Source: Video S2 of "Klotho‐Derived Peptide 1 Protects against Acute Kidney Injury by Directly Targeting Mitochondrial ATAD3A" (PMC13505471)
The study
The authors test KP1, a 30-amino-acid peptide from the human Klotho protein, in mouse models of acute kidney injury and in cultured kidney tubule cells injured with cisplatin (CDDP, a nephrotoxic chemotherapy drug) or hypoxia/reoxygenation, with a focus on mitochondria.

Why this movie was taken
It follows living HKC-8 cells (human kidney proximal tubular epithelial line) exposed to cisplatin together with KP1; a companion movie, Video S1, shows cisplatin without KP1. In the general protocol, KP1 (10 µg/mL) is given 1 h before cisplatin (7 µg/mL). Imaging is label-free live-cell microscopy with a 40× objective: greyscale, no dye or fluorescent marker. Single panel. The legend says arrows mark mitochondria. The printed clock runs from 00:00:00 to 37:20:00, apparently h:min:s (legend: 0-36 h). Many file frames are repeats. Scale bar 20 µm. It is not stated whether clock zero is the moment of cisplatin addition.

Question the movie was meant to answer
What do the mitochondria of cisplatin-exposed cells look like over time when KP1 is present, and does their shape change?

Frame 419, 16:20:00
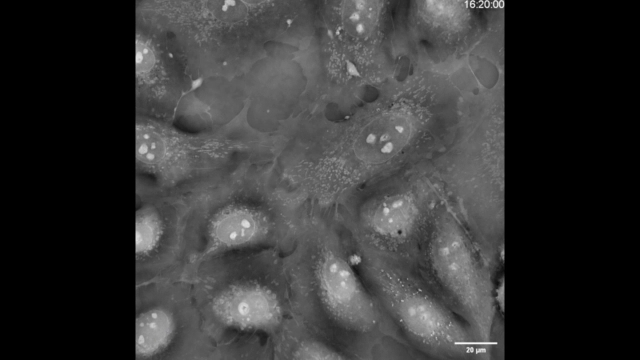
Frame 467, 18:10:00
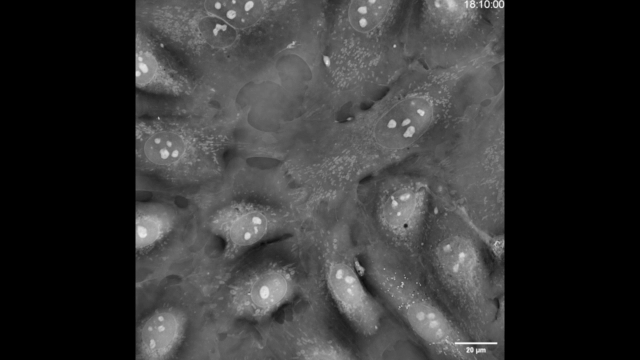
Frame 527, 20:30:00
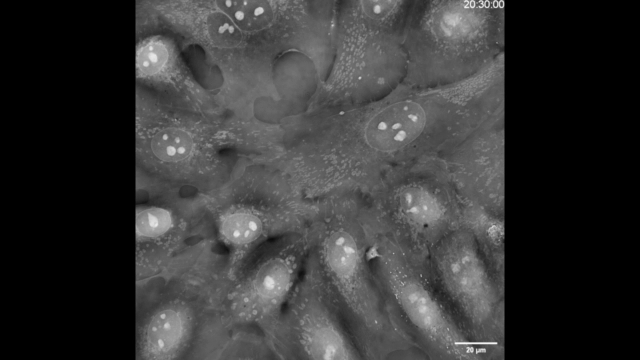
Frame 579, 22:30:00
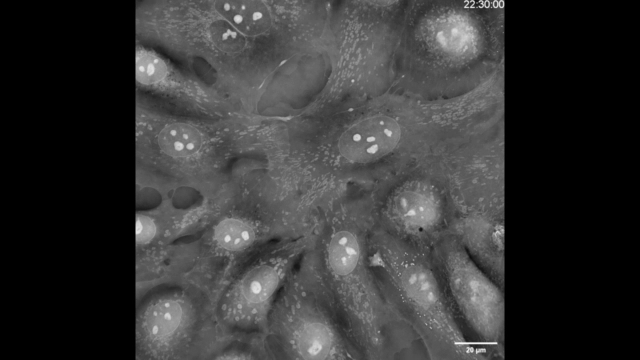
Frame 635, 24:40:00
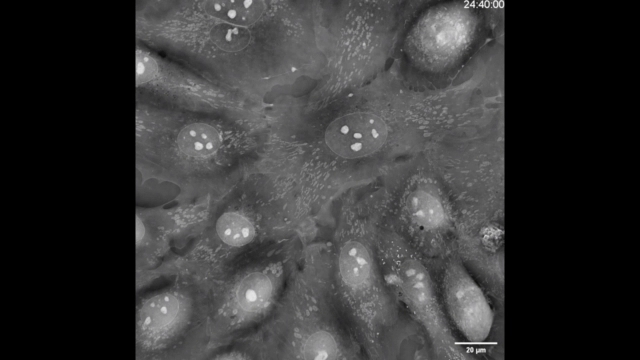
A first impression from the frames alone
Round and ring-like organelles arise in one living cell and later become scarcer while neighbours keep rods. Frames: bodies become stouter by about 16:00, oval or ring-like from about 16:30, and some reach 2-3 µm at 20:30. Rods predominate again by 35:10. The earlier notes' measurements put wide bodies near 15%, then 40%, then 22%. The cell stays motile and attached throughout. Knowledge: mitochondrial swelling and ring or donut forms can be reversible under depolarisation or oxidative stress. Inference: this cell may pass through and survive a mitochondrial injury episode, and a population average would hide that. Organelle identity is unproven.

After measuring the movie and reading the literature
One drug-exposed cell's organelles round up, partly re-elongate
In one of six kidney cells measured in the cisplatin-plus-KP1 movie, organelles that look like mitochondria became 2-2.6 µm balls and a few rings, most often at about 19-24 h; round forms later became fewer, stout ones remained, and the cell stayed attached.

What cannot be tested comes first: there is no organelle marker, no focus stack and no untreated movie, so organelle identity and cause stay open.

Human kidney tubule cells in this label-free movie contain slender grey rods, which the authors call mitochondria. The question was whether one lower-left cell passes through a phase of round and ring-like organelles and recovers while neighbours keep rods.

The rise is real. I followed the cell by its nucleolus through every distinct frame. At 10-minute steps a ring appears around 18 h, dense balls follow, and at about 20 h some balls carry a rod-like tail. The largest measure 2.0-2.5 µm with a meter checked on synthetic discs. Bodies both wide and round go from 4% [1-7] at 9-13 h to 16% [13-20] at 19.5-23.5 h. Four variants of the measure agree.

It is mostly this cell. At the peak time four further cells in the movie show 3-4% and five cisplatin-only cells 1-6%; the central cell gave 8% in a looser region. So 1 of 6 measured cells with KP1 and 0 of 5 without had the strong episode. But 'neighbours keep rods' is too strong: stout or oval bodies occur in cells below and at the left, a corner cell reaches 10-12% late on few bodies, and single 2 µm balls exist without KP1.

Recovery is partial. Round wide bodies fall to 6% [3-9], but all wide bodies fall only from 26% to 19%, with nearly the same number per frame. Stout bodies still line the cell at 35-37 h. A group of about ten stout bodies looks now round, now elongated and parallel, within about an hour, so tilt or stretching probably explains part of the return to rods.

I favour mitochondria shortening into globules under stress, with partial re-elongation (about 65%). Tailed balls resemble the bulb-on-a-tube stage of uncoupled mitochondria, though that change took minutes. High-amplitude swelling fits less well, since it lowers label-free signal and these balls are bright. Endolysosomes or mitophagy bodies remain possible (about 20%). 'Injury episode' is inference; remaining attached to the end is seen.

The source paper already states swelling and fragmentation followed by rod recovery within 36 h with KP1. Fig 9a, which shows this experiment, could not be opened. What is left as new is one cell's late timing and incomplete return. That averages hide it is plausible but untested, because my pooled counts are contaminated. This is a modest lead; a matrix reporter with LAMP1, a focus stack and untreated cells would decide it.

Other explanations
(a) Endolysosomes, autolysosomes or mitophagy bodies, about 20%. For: round, dense, 2+ µm, next to small dark vacuoles. Against: tails, continuous sizes with rods, groups of ellipses that align together. Not excluded without LAMP1.
(b) Viewing angle and cell flattening, about 12% as the whole cause, probably part of the 'recovery'. For: a group of about 10 stout bodies looks round at frames 599-647, elongated and parallel at 651-655 and 695-703, mixed at 725-749 (by eye; the automatic split in a check left out touching members, took in neighbours' objects and showed no clear trend). The cell is rounded and bright before about 17 h and after about 27 h, which hides perinuclear bodies. Against: balls are wider than the rods beside them.
(c) Focus or sharpening artefact, <5%: sharpness drifts slowly, 3.65-4.52, and other cells do not follow.
(d) Lipid droplets, <5%: grey level too low (inference).

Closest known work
Nearest: PMC13505471 (source, opened passages): swelling and fragmentation, then rod recovery, stated for cells in general. Differs: no single-cell course or rings in the text found; recovery called complete. Left as new: one cell's later timing and its incomplete return.
PMC5762872 (opened passages): uncoupled mitochondria shorten through a bulb on a tube into globules that look like rings but are indented spheroids, within minutes. Same shapes; differs in drug, speed and label; no recovery passage was returned for my search words.
PMC6922317 (opened passages): label-free refractive-index imaging resolves mitochondria, checked with Mito-YFP; different instrument, no cisplatin.
PMC13192729 (opened passages): swelling in living cells lowers label-free scatter, heterogeneously; argues against gross swelling for bright balls.
PMC5320486, PMC12377718, PMC5400560, PMC10564883 (abstracts only): spherical mitochondria under oxidative stress; lasso and donut forms in hypoxia; fission in cisplatin-treated tubular cells (last two).

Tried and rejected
A half-maximum width detector failed in the bright perinuclear zone; replaced by a Laplacian outline with synthetic calibration. A whole-field script returned nothing and was split. Without the contrast cut the trend is noisier: round-wide 2% at 9-11 h, 13% at 21-23 h, 5% at 23-25 h, 12% at 25-27 h, 5% at the end. Whole-field S1 and S2 fractions show no clear episode but include nucleoli and debris, so they neither compare treatments nor test whether averages hide this cell. Automatic cluster tracking was unreliable. Control-cell tracks slipped at some frames (minimum scores 0.28-0.77) and sample sizes differ. End-on rods as the whole explanation was rejected on width.

